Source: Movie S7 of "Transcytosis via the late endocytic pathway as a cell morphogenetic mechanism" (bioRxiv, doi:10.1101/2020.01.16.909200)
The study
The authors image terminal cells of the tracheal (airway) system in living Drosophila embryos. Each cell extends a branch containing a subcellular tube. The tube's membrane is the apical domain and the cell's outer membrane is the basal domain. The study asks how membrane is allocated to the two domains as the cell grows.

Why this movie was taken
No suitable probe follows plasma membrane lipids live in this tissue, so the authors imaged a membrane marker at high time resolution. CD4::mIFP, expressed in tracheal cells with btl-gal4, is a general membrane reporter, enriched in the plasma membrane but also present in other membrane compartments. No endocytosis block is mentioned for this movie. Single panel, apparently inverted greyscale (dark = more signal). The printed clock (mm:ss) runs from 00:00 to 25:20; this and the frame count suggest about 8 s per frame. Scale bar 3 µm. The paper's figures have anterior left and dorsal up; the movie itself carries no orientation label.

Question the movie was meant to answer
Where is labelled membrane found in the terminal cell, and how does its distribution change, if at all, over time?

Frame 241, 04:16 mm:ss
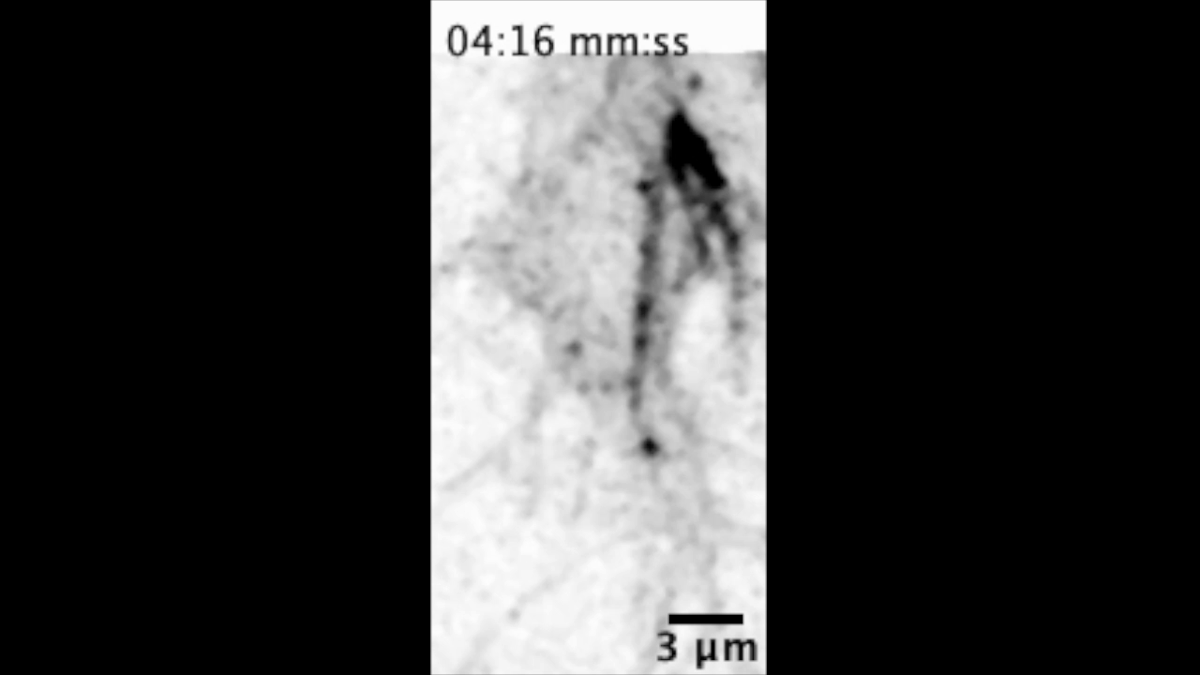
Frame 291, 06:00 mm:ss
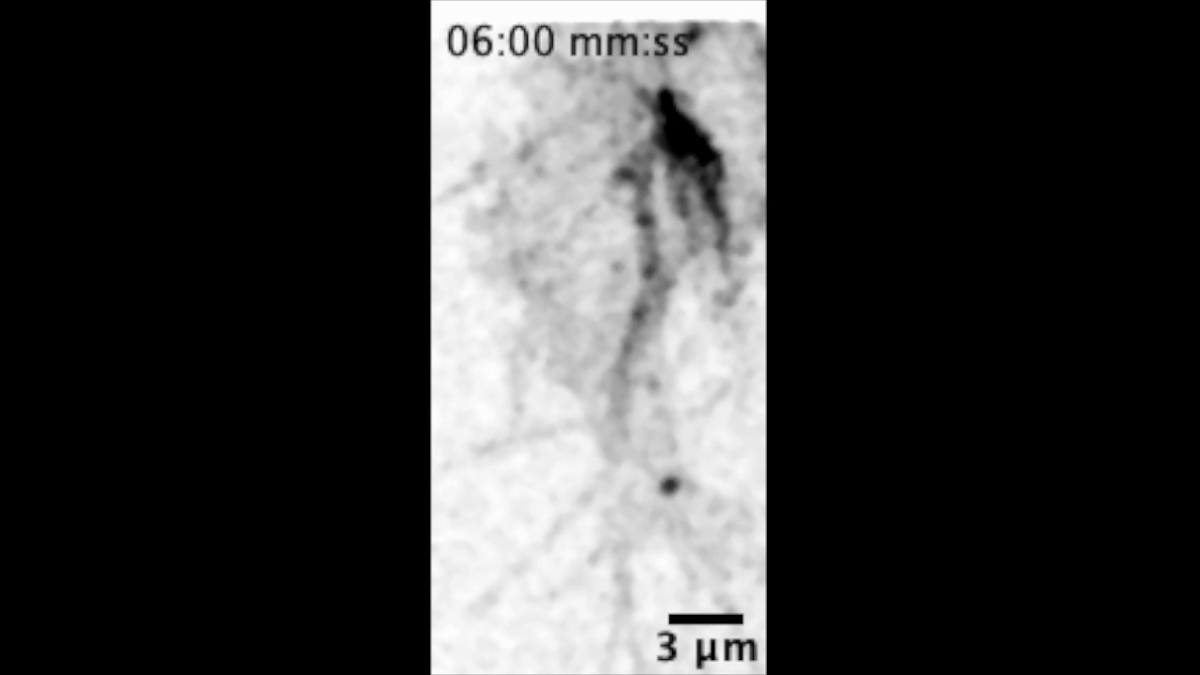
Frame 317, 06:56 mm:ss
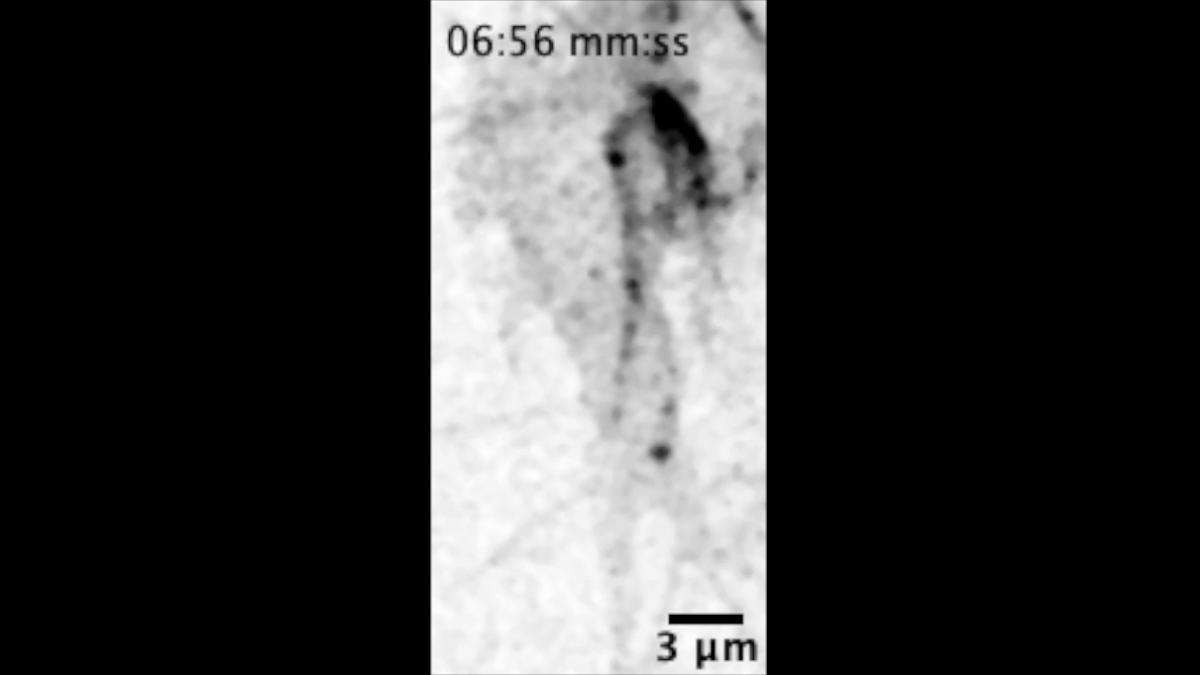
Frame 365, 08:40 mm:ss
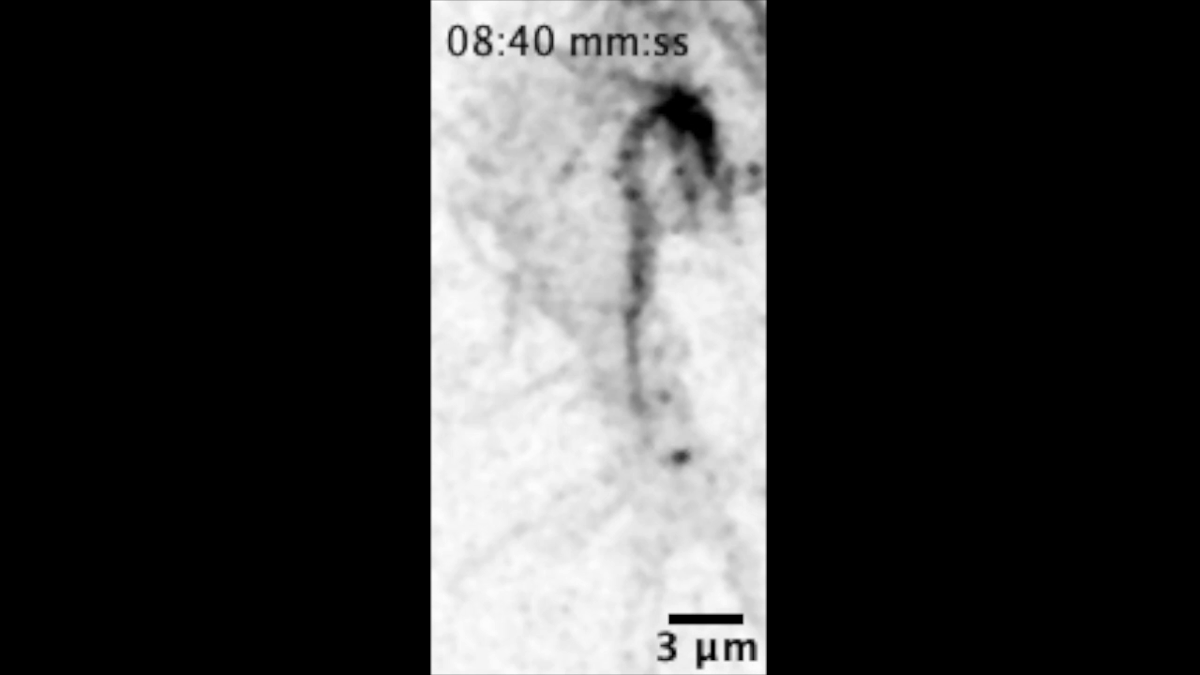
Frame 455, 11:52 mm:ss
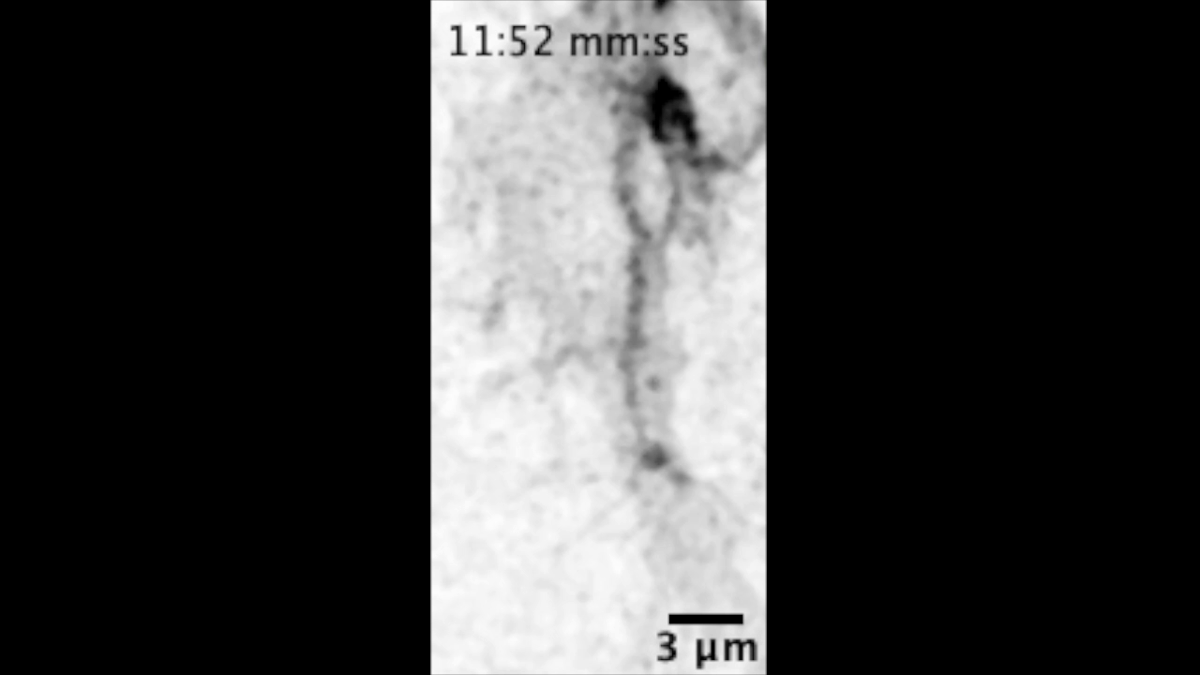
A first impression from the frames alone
Large compact membrane puncta recur ahead of the internal tract for most of the movie, while the tract grows toward them. Seen: from about 03:36 a dense punctum lies at or up to a few micrometres beyond the tract's end. It goes out and back several times (out by 06:00, back by 06:56, out by 08:00, back after), yet sits farther out by 18:16 and 21:36 while the beaded tract lengthens behind it. At 04:56 and 15:12 thin strands reach it, then fade. Known: endosomes can route plasma-membrane proteins from one domain to another. Inference: it could be a large late endosome or multivesicular body that collects membrane and feeds the growing apical tube. A mere passenger would be expected to drift, be left behind or be carried away. Unbroken identity over the movie is not certain.

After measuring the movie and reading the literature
Endosome spot stays ahead of growing tube
In one growing fly airway cell, a bright membrane-rich spot sits roughly one to three micrometres beyond the visible end of the internal tube for most of about 19 minutes and advances at about the tube's pace; the source paper already shows such spots and identifies most as late endosomes.

Terminal cells of the fly airway lengthen while a membrane tube grows inside them. The first reader noticed dense membrane spots just beyond the tube's end and proposed that a late endosome feeds the tube. No test available here can show feeding; the one I ran found nothing and was weak.

The spot is real, in this one cell. From 03:36 it can be followed at 142 time points until it approaches the bottom edge after about 22:24. Identity is ambiguous at nine points, mostly around 11:00 to 12:00, when other puncta come close. It exceeds any background fluctuation in 98.6% of points and is the strongest distal punctum in 85%. Frames are decoded more than once, but 191 distinct time points remain. Puncta near the tract at the end of the movie are not this one.

It lies a median 1.2 to 2.9 µm beyond the tract's end, depending on how a dim end is defined; by the most permissive definition it is not ahead in 20% of points. Punctum and tract advance at similar rates, 0.27 and 0.26-0.31 µm/min. The lead shrinks early, from 2.9 to 1.8 µm, then holds near 2.0. The out-and-back moves, about 1 µm each, have no detectable relation to tube advance, but a true follower would have been missed most of the time. Thin strands to the spot are visible at times, yet one projected channel cannot show continuity.

Two of four other movies opened agree. In S2, puncta ahead of the Par3-marked tube carry Par3, though few are present in the first 5.7 minutes. In S6 the tip punctum carries FGF receptor. S1 is mixed. The PH::GFP control shows no clear equivalent, as the paper says of PH markers.

The source paper already says most of this. Fig. 1 marks these puncta ahead of the tube, Fig. 6A shows a similar arrangement, and Fig. 6I shows that nearly all CD4 vesicles carry Rab7. It concludes that they are late endosomes and multivesicular bodies, supplied by endocytosis from the tube, and its model sends material to the basal membrane, back to the tube, or to degradation. The identity guess therefore fits the paper's markers, though this punctum carries none. Feeding is the weak part: when dynamin is blocked these endosomes disappear while apical membrane continues to grow, although disrupting Shrub stops both domains.

What is left is the lead of a single punctum in one cell, which a passenger in the tip cytoplasm would also show. I judge this an ordinary, already explained feature. The legend's '8 frames per second' should read 8 s per frame.

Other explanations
1) Nascent tube or detached lumen fragment ahead of the tip. For: carries Par3, Par6 and Crb; sometimes touches the tract. Against: lacks PH markers and carries late endosomal markers. About 0.04.
2) Golgi or outgoing secretory carrier. For: Golgi lies ahead of the tube (Fig. 1C, E). Against: Crb::GFP there is mature, and Rab7/Spin are present. About 0.02.
3) Passive passenger at the cell tip. For: net speed equals tract growth and no lead-lag is seen. Against: brief moves faster than net growth. Compatible with endosome identity; it concerns the dynamics only. About 0.5 versus actively held by motors; growth-cone motion and tissue drift were not measured, so the two cannot be separated here.
4) Fluorophore aggregate or overexpression artefact. For: overexpressed reporter. Against: endogenous Crb::GFP, endogenous Rab7::YFP and FGFR::GFP under its own promoter mark puncta at the same place. About 0.01.
5) Imaging artefact (noise, dimming, repeated frames). Contrast is far above background despite overall signal falling to about half. Very unlikely.

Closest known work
Nearest, opened: PMC7429744, the published EMBO J version of this paper. Same tip puncta, same movie type, same late endosome conclusion. It adds shrb mutants and a Rab11 test, and reports that apical membrane keeps growing when late endosomes are lost to dynamin block. Left as new: only the time course of one punctum's lead over the tube end in one cell, which I did not find plotted in the passages read.
Gervais & Casanova 2010, as cited there (not opened): Par3 ahead of the tube, moving from tube to tip.
PMC7056964 (opened, searched passages): Rab requirements in larval terminal cells; no matching time-lapse in the passages read.
PMC5931541 (abstract only): Rab11 and AFF-1 dependent trafficking extends the C. elegans duct tube; related to the reader's feed hypothesis, in a different cell.
PMC7661041 (abstract only): Shot links microtubules and actin to guide the same lumen.
PMC8021397 (abstract only): exocyst and PAR-6 extend an intracellular tube in worms.

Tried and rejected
Lead-lag of punctum on tube tip: nothing found; the positive control shows low power (10%, 32% and 67% detection at gains 0.5, 1 and 1.5). The seven outward moves had inconsistent tip changes at 180 s, from -2.0 to +4.2 µm (six measurable), dominated by tip-finding error. First ridge-based tip finder with absolute thresholds: failed as signal dimmed and gave a false negative slope. Rank and ambiguity figures from a three-axis filter in checks were invalid (NaN) and were redone in a check, where the punctum is top-ranked in 85%, not 100%. First S2 tip finder jumped at 18.6 min; the second still falls short in some late frames. Whole-field registration for drift failed, giving shifts of over 100 px, so slow tissue drift is not removed; lead over the tip is less exposed to it. Passenger motion against the growth cone was not measured.

